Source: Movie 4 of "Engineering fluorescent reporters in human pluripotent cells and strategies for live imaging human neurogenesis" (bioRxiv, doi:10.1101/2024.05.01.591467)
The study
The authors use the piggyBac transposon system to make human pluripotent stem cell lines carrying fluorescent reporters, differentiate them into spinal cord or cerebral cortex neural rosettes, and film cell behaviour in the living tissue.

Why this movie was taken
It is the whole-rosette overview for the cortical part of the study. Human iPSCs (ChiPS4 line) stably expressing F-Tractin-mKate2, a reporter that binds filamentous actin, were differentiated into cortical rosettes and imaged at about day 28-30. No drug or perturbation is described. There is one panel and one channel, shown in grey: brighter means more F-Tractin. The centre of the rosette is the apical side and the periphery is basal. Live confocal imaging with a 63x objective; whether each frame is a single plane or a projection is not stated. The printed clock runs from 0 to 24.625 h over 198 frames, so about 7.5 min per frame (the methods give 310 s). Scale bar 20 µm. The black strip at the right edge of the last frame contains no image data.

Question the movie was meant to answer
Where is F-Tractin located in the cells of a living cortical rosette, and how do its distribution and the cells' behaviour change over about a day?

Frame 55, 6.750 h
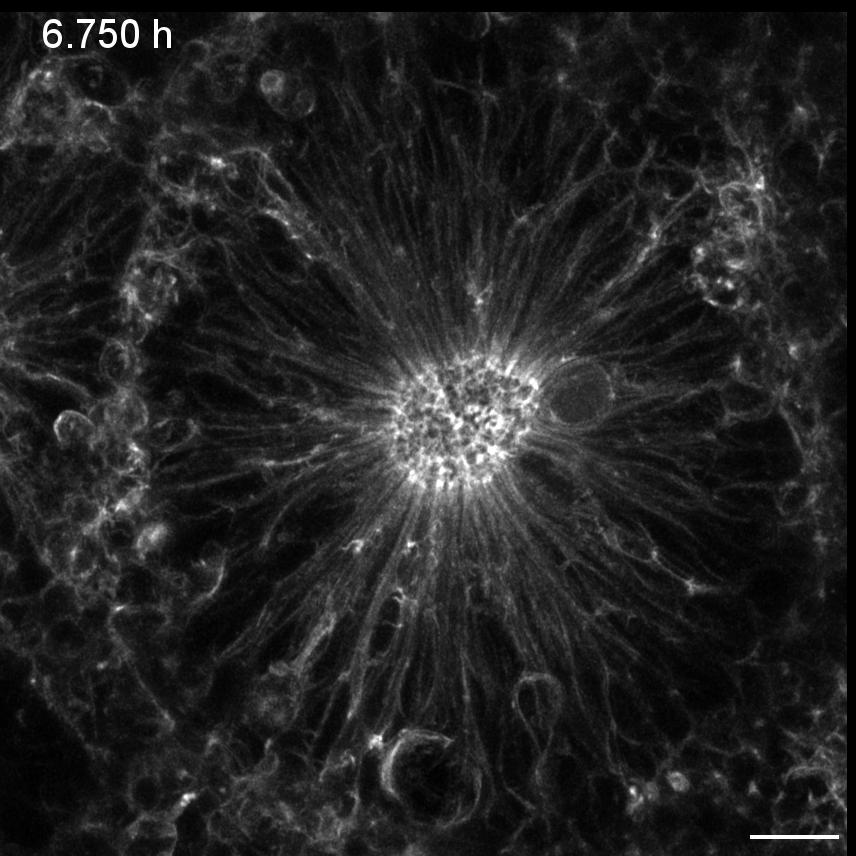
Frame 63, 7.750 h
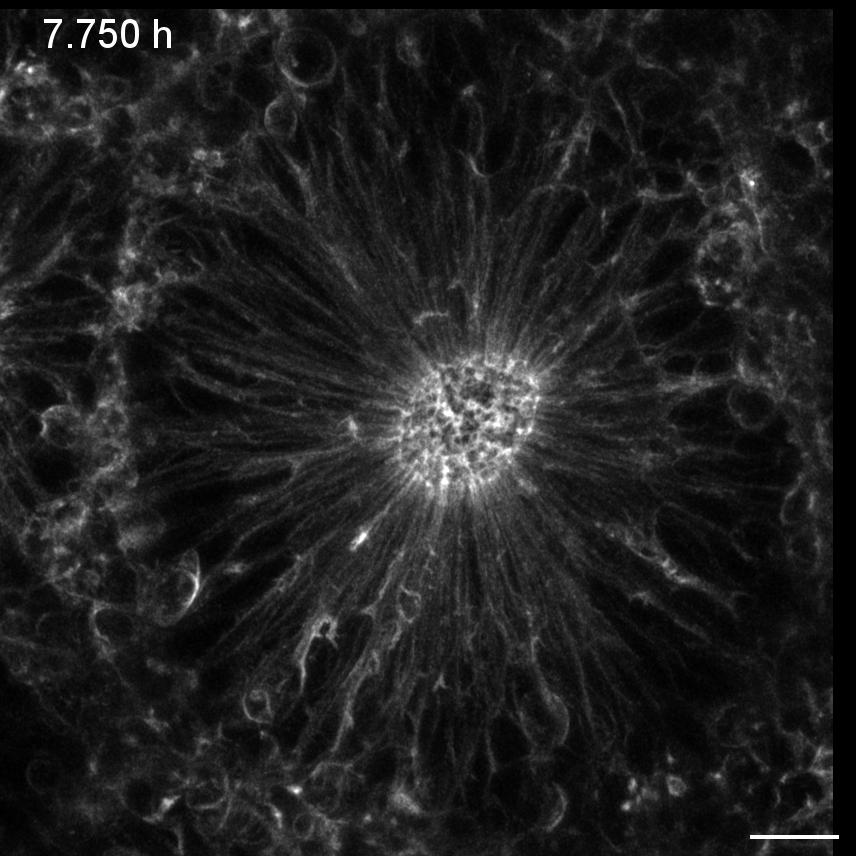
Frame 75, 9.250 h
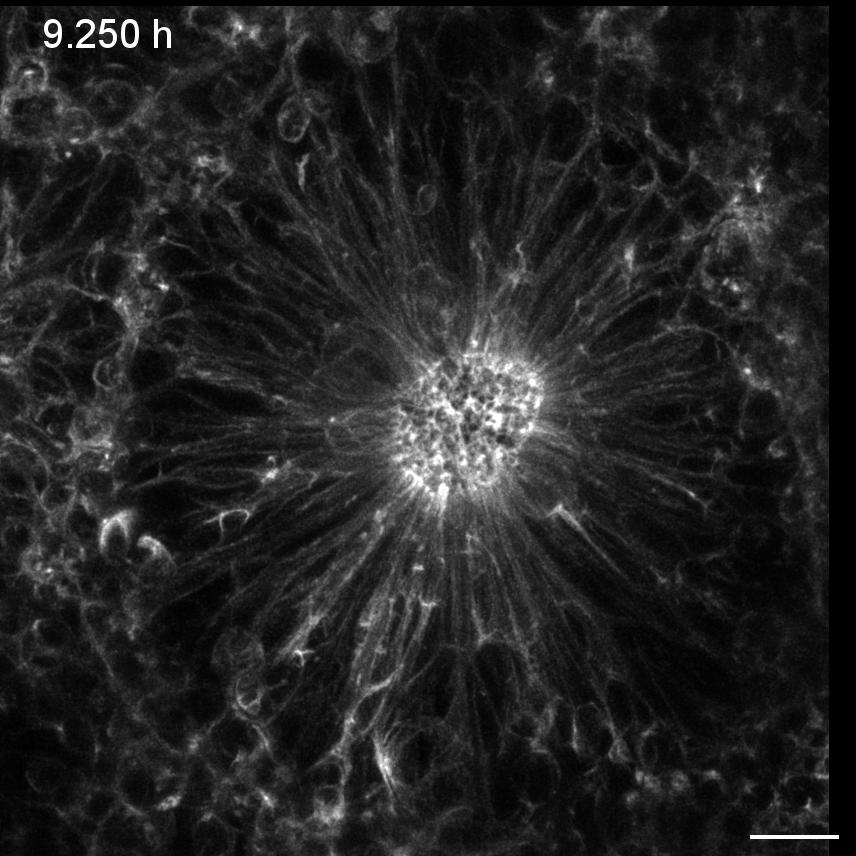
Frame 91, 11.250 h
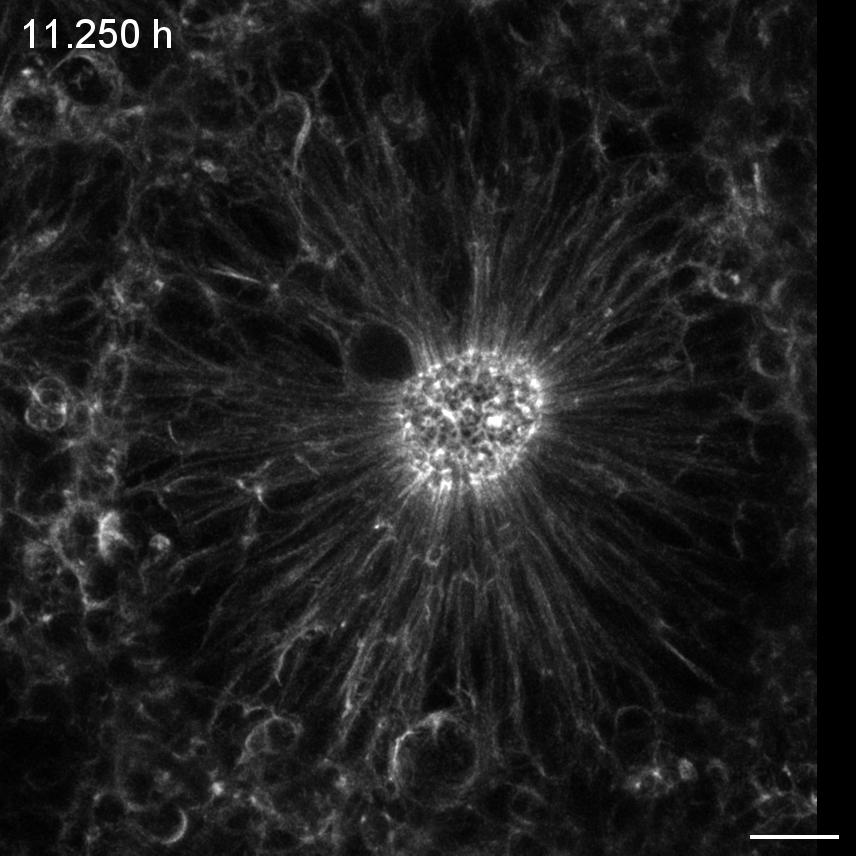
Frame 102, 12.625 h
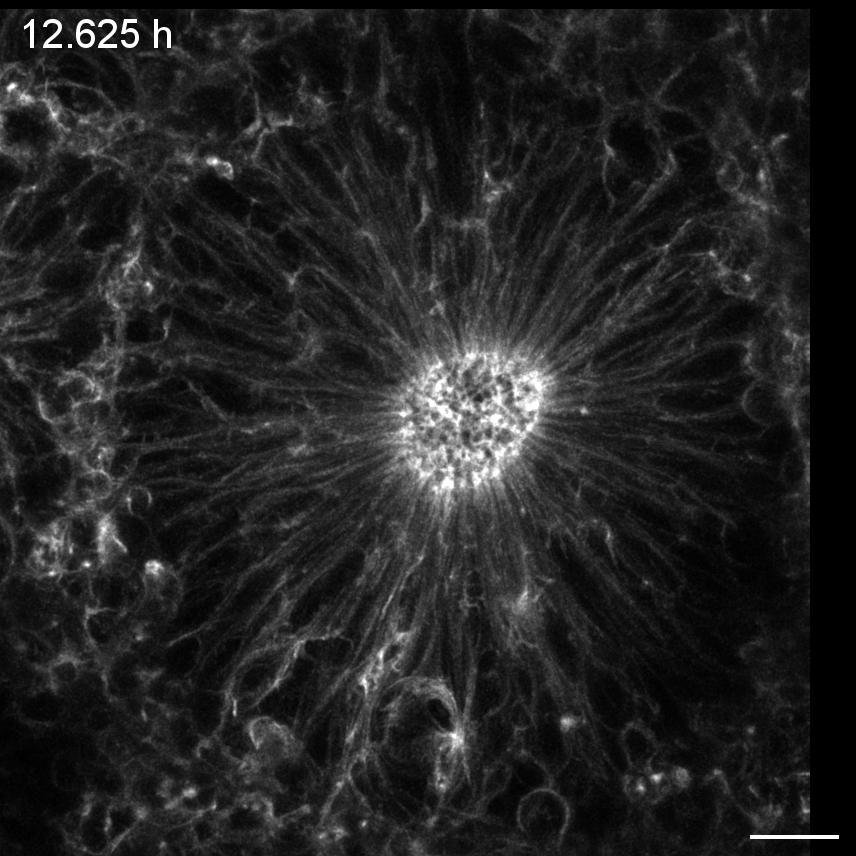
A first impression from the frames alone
Giant spheres almost empty of reporter repeatedly open and close at nearly the same basal site. Seen: thin-rimmed spheres or ovals of about 20-24 µm, darker inside than any rounded cell, are present at about 6.25, 10.625, 15.5-17.5 and 19.5-22.5 h within a small zone that drifts slowly. Several acquire one-sided actin, internal arcs or haze before they shrink (6.75-7.25, 10.875-11.5, 23.0-23.5 h). One disappears by 17.75 h without visible rim thickening. Known: ordinary blebs contain cytosol and retract within minutes, so these are too empty and too slow. Inference: a fluid-filled extracellular cyst or giant vacuole may fill osmotically and be closed or drained by surrounding actomyosin, a fill-and-collapse cycle several hours long. A series of unrelated gaps is the main alternative.

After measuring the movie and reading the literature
Large dark spheres reappear at one rosette-edge spot
At one spot on the outer edge of one living human cortical rosette, large round spaces almost empty of the actin reporter appeared four times in a day and were lost again, each loss taking about 15 to 55 minutes, but the movie cannot show whether this is a fluid pocket filling and draining or different objects crossing the focal plane.

The tests that would decide this finding (fluid dye, membrane marker, depth, myosin or osmotic perturbation) cannot be run on a one-channel movie, so what the spheres are and how they close is untested.

What is seen is clear enough. Beyond the radial processes on the lower side of this one rosette, large rimmed spaces nearly free of F-Tractin appear in four episodes: frames 46-59, 84-93, about 121-143 and about 148-189. A strict filter, designed after seeing them, places 26 of 28 detections at this site; these are repeated frames of four linked episodes. Open spheres are roughly 20-24 µm across.

They are unlike the dividing cells measured here, whose cytoplasm is about 1.7 times the frame median; sphere centres fall to 0.07-0.10. Darkness alone is not special, since small patches elsewhere reach 0.11-0.16.

Several begin as an irregular gap between splayed processes, round up, gain a one-sided rim and then fill, the loss taking about 15-55 min by eye. In one episode the interior brightens from 0.25 to 0.79 and clears to 0.26 between frames 172 and 179 with the outline near 11 µm. A rigid sphere leaving focus should haze only when its section is small, which favours infilling or a flattened pocket.

Several measurements count against a simple fill-and-collapse story. The tissue to the lower right changes unusually between frames at 48-49, 56-58 and 178, matching one opening, one loss and the clearing in the fourth episode, so a shift of plane may contribute there; it does not at 173-177 or 184-189. The depth-return test was inconclusive. Filling is not monotonic and traced outlines do not shrink smoothly. Other bodies occupy the site between episodes, and the apparent apical mesh area halves, compatible with slow drift.

I favour a fluid-filled space that truly changes shape, at about 40%; objects crossing the plane about 35%; a giant bleb or swollen cell about 15%. One cavity recurring four times is about 15% likely.

I found no mention in the source text; Fig 4C shows only 0 and 24 h, and Figs S2 and S3 do not show the site over time. Three other movies inspected give no repeat but are not fair tests. The nearest paper opened models giant vacuoles as inverse blebs in eye endothelium; recurrence at a neural basal site would be the new part. The authors' z-stacks would separate the main readings. One site in one rosette, near debris: modest interest.

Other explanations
1. Different or persistent objects moving through one plane, about 35%. For: other bodies at the site between episodes; similarity drops at f48-49, f56-58, f178; thresholded mesh area falls from 1182 to 552 µm² over the movie, compatible with slow z drift, constriction or bleaching; plane shown not stated, stack only 14.4 µm. Against: no drop at f173-177 or f184-189 or around f85-93; concentration at one site. Z-return test inconclusive: annulus similarity f172-175 0.735, f172-179 0.518, f169-172 0.846, f175-179 0.475, f179-182 0.486; the surroundings change more after f175 than before, which neither shows nor excludes a plane change. 
2. Giant bleb or swollen dying cell with cortex regrowing inside, about 15%. For: rimless dark expansion, one-sided rim, inner arcs; debris nearby. Against: interior far darker than mitotic cytoplasm (a swollen cell could be that dilute); hours-long fourth episode. 
3. Reporter-negative cell or large nucleus, about 5%. For: polyclonal line, 92.7% mKate2-positive by FACS. Against: authors report no silencing; size and tens-of-minutes changes. 
4. Display or decoding artefact, under 1%. Remaining few percent unassigned.

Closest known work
Nearest opened: PMC9944300 (keyword passages): giant vacuoles in Schlemm's canal endothelium as inverse blebs. Same: rounded fluid spaces that inflate, gain an actomyosin cortex and collapse. Differs: pressure-driven endothelium, lifetimes of tens of minutes. Left as new, if real: recurrence at one basal neural site over a day. 
PMC11542918 (keyword passages): giant unilocular vacuole filling most of a cell. Differs: detached mammary cells after actin inhibition, vacuole fusion over hours, not in adherent cells. 
Abstract only: PMC10656516 hydraulic microlumens in vesicles; PMC8445475 lumen coarsening theory; PMC8664257 inflation-deflation of whole Hydra spheroids; PMC4632591 bleb retraction by a cortex reforming inside; PMC4608579 live imaging of human neural rosettes, cavities not mentioned in the part of the abstract shown. No match for recurring basal cavities in rosettes in 6 searches of titles and abstracts, a limited search.

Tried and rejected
Distance-transform search dominated by border padding and periphery. First ring filter unselective, 19,745 hits; replaced by a stricter one. Ordinary mitosis rejected on size, interior brightness and, for the fourth episode, duration. A focus jump is not supported at f173-177 or f184-189 but is NOT excluded at f48-49, f56-58 and f178. Z-return registration inconclusive. Unique darkness rejected. Smooth measured shrinkage not shown by the tracer. Regular period rejected.

